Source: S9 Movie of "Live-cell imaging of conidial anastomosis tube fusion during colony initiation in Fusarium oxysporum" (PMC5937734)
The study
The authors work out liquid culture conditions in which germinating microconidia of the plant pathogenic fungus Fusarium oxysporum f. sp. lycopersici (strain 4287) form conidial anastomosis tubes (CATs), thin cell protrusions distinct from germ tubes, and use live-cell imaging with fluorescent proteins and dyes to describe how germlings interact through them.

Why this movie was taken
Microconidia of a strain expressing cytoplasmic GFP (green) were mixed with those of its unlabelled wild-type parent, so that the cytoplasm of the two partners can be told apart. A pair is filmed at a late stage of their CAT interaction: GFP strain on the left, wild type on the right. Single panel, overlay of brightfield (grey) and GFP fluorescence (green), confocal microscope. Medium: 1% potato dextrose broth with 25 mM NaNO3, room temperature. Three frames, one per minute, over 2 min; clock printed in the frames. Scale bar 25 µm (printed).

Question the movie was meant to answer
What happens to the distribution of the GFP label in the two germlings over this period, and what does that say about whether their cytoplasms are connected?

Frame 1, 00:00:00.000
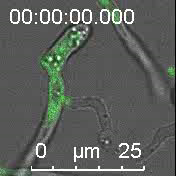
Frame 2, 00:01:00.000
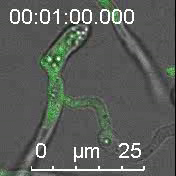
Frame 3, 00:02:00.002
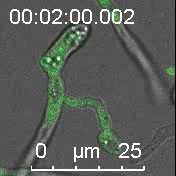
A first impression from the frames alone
Recipient fills like a compartment behind one tight pore, which suggests a sub-micrometre opening that had not widened by 2 min. Seen: the tube goes from background to a little over half the donor level, then to about 85%, without a strong gradient along it. The main drop at 1:00 lies just beyond the stub. Inference: a small, fairly evenly filled compartment behind a resistance at the stub-tube interface would look like this, whereas slow diffusion along the tube would leave a gradient. If filling is a single exponential, the gap to the donor shrinks from about 0.45 to 0.15 in one minute. That gives a time constant near 1 min and puts opening roughly 10-20 s after the first frame. With an assumed cytoplasmic GFP diffusion coefficient near 10 µm²/s and an accessible recipient volume near 100 µm³, the pore would be a few tenths of a micrometre wide, well below the roughly 2 µm tube. This predicts that small proteins mix before nuclei or large vacuoles can pass. Two filled time points cannot test the exponential form, so a fast burst followed by slow filling is possible.

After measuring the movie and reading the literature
Two-minute GFP transfer cannot fix pore size
In the one fungal cell pair filmed, green protein filled the unlabelled partner within two minutes with a drop at the junction and also a gradient along the tube, so a narrow opening is possible but its size, and whether it widened, cannot be read from three compressed frames.

What could not be tested comes first. Only one fusion (1 of 1) was filmed with cytoplasmic GFP, at one frame per minute, and 0 of 3 other movies opened contains such a transfer. The pore's width, and whether it widened, were therefore not observed.

A GFP-filled germling of Fusarium oxysporum joins an unlabelled one. The first reader proposed even filling behind one tight pore of a few tenths of a micrometre that had not widened by 2 min.

The filling is real. The tube is at background at 0:00, about half the donor level at 1:00 and roughly 55-90% of it at 2:00. The drop just beyond the donor stub at 1:00 is also real: the paper's GFP-only panel 14B shows it and 14C does not.

The evenness is not. Coarse colour blocks flatten the movie. Dividing the 1:00 signal by the 2:00 signal at each position gives about 0.8 near the junction and 0.5 at the far end. The same measure is flat along the donor, 0.93-1.09, and in a reference hypha. Colour and brightness disagree about where the fall lies, so its shape is uncertain. The donor germ tube also dims by about 25%, its conidium by 11%, with inconsistent references; a gap to a fixed donor is thus unsafe.

A diffusion model was fitted for three donor courses and three versions of the profile. Best fits give the junction a resistance equal to about 4-8 µm of tube, an ideal hole of 0.5-1.2 µm. Very tight junctions are worse in all nine variants but not excluded. No junction resistance is also worse in all nine, but only slightly if the donor is held constant. A constriction is therefore favoured weakly, and its size is barely bounded. The drop's absence at 2:00 fits equilibration and widening alike.

An inclusion in the tube moves about 0.4 µm, slightly more than local drift. That argues against large plug flow unless it is anchored, but a small push cannot be ruled out.

The source paper shows the transfer as "immediate flow and mixing"; I found no kinetics or pore size in the passages read or in Fig 14. In Verticillium, 47 filmed fusions showed a burst then slower mixing, with nuclei passing later. In Neurospora, a ring around the forming pore expands. A briefly restrictive opening is an ordinary expectation. What is new is a weak bound from one pair; imaging several fusions at one frame per second would settle it.

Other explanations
(1) The strong claim: one tight pore of a few tenths of a micrometre, well-mixed recipient, not widened by 2 min; about 12%. For: junction step at 1:00 (1 of 1). Against: gradient along the tube; 32-64 µm equivalent resistance is worse than 4-8 µm in all 9 model variants (e.g. 2.1-3.4 v 0.2; 4.0-5.1 v 1.5), though not excluded. Step gone at 2:00 fits both equilibration and widening.
(2) Junction wide open from the start, opening about 20-30 s before frame 2; about 20%. For: explains the gradient; acceptable if donor dimming is partly bleaching or focus (chi-square 1.2 v 0.4). Against: underpredicts the step.
(3) Burst of flow then slow mixing, as in Verticillium; about 20%, overlapping the above. For: authors write "immediate flow"; the inclusion may move slightly away from the junction. Against: motion is at most about 0.3 µm beyond drift, but the inclusion may be anchored.
(4) Compression or focus makes the step; under 10%. Against: present in Fig 14B, absent in 14C. Compression does make the movie look even.
(5) A septum or vacuole limits the donor: modifier only; donor conidium loses less than germ tube.

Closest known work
Nearest: PMC8139932 (opened by passages), Verticillium dahliae, cytoplasmic sGFP with unlabelled partners, 47 fusions: sudden burst then gradual intermixing, temporary restriction at septa; nuclei pass 0.5-2 h after the cells join. Same assay and a fast-then-slow filling; it already shows proteins mixing before nuclei. Differs: organism, restriction at septa, no pore width in the passages read. PMC12561907 (opened by passages), Neurospora: GFP-CSR-3 ring expands at germling fusion sites, read as surrounding the forming pore; no transfer kinetics. PMC3271119 and PMC2868043, opened by passages: no pore kinetics found. From memory and untested: yeast mating work estimating pore permeance from GFP transfer; searches 10, 25 and 34 did not return it. Left as new: only a weak, model-dependent bound on junction resistance in one F. oxysporum pair.

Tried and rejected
Single-exponential rate and opening time: two filled points, a dimming donor and an unknown start leave them unconstrained. The reader's 10-20 s opening is not excluded (best chi-square 2.6 at 10 s, 0.8 at 20 s, 0.1 at 30 s). Protein-before-organelle order: S6 has no cytoplasmic label, and a droplet or vacuole-like body is clear in the upper tube only by about frame 190; S10 has 5-min sampling and no opening time; S12 starts joined; neutral. My earlier statement that the inclusion's motion equals drift was too strong: it exceeds the tube's own drift. Overlay intensities are not linear concentration data. Fig 14 could only be judged by eye.

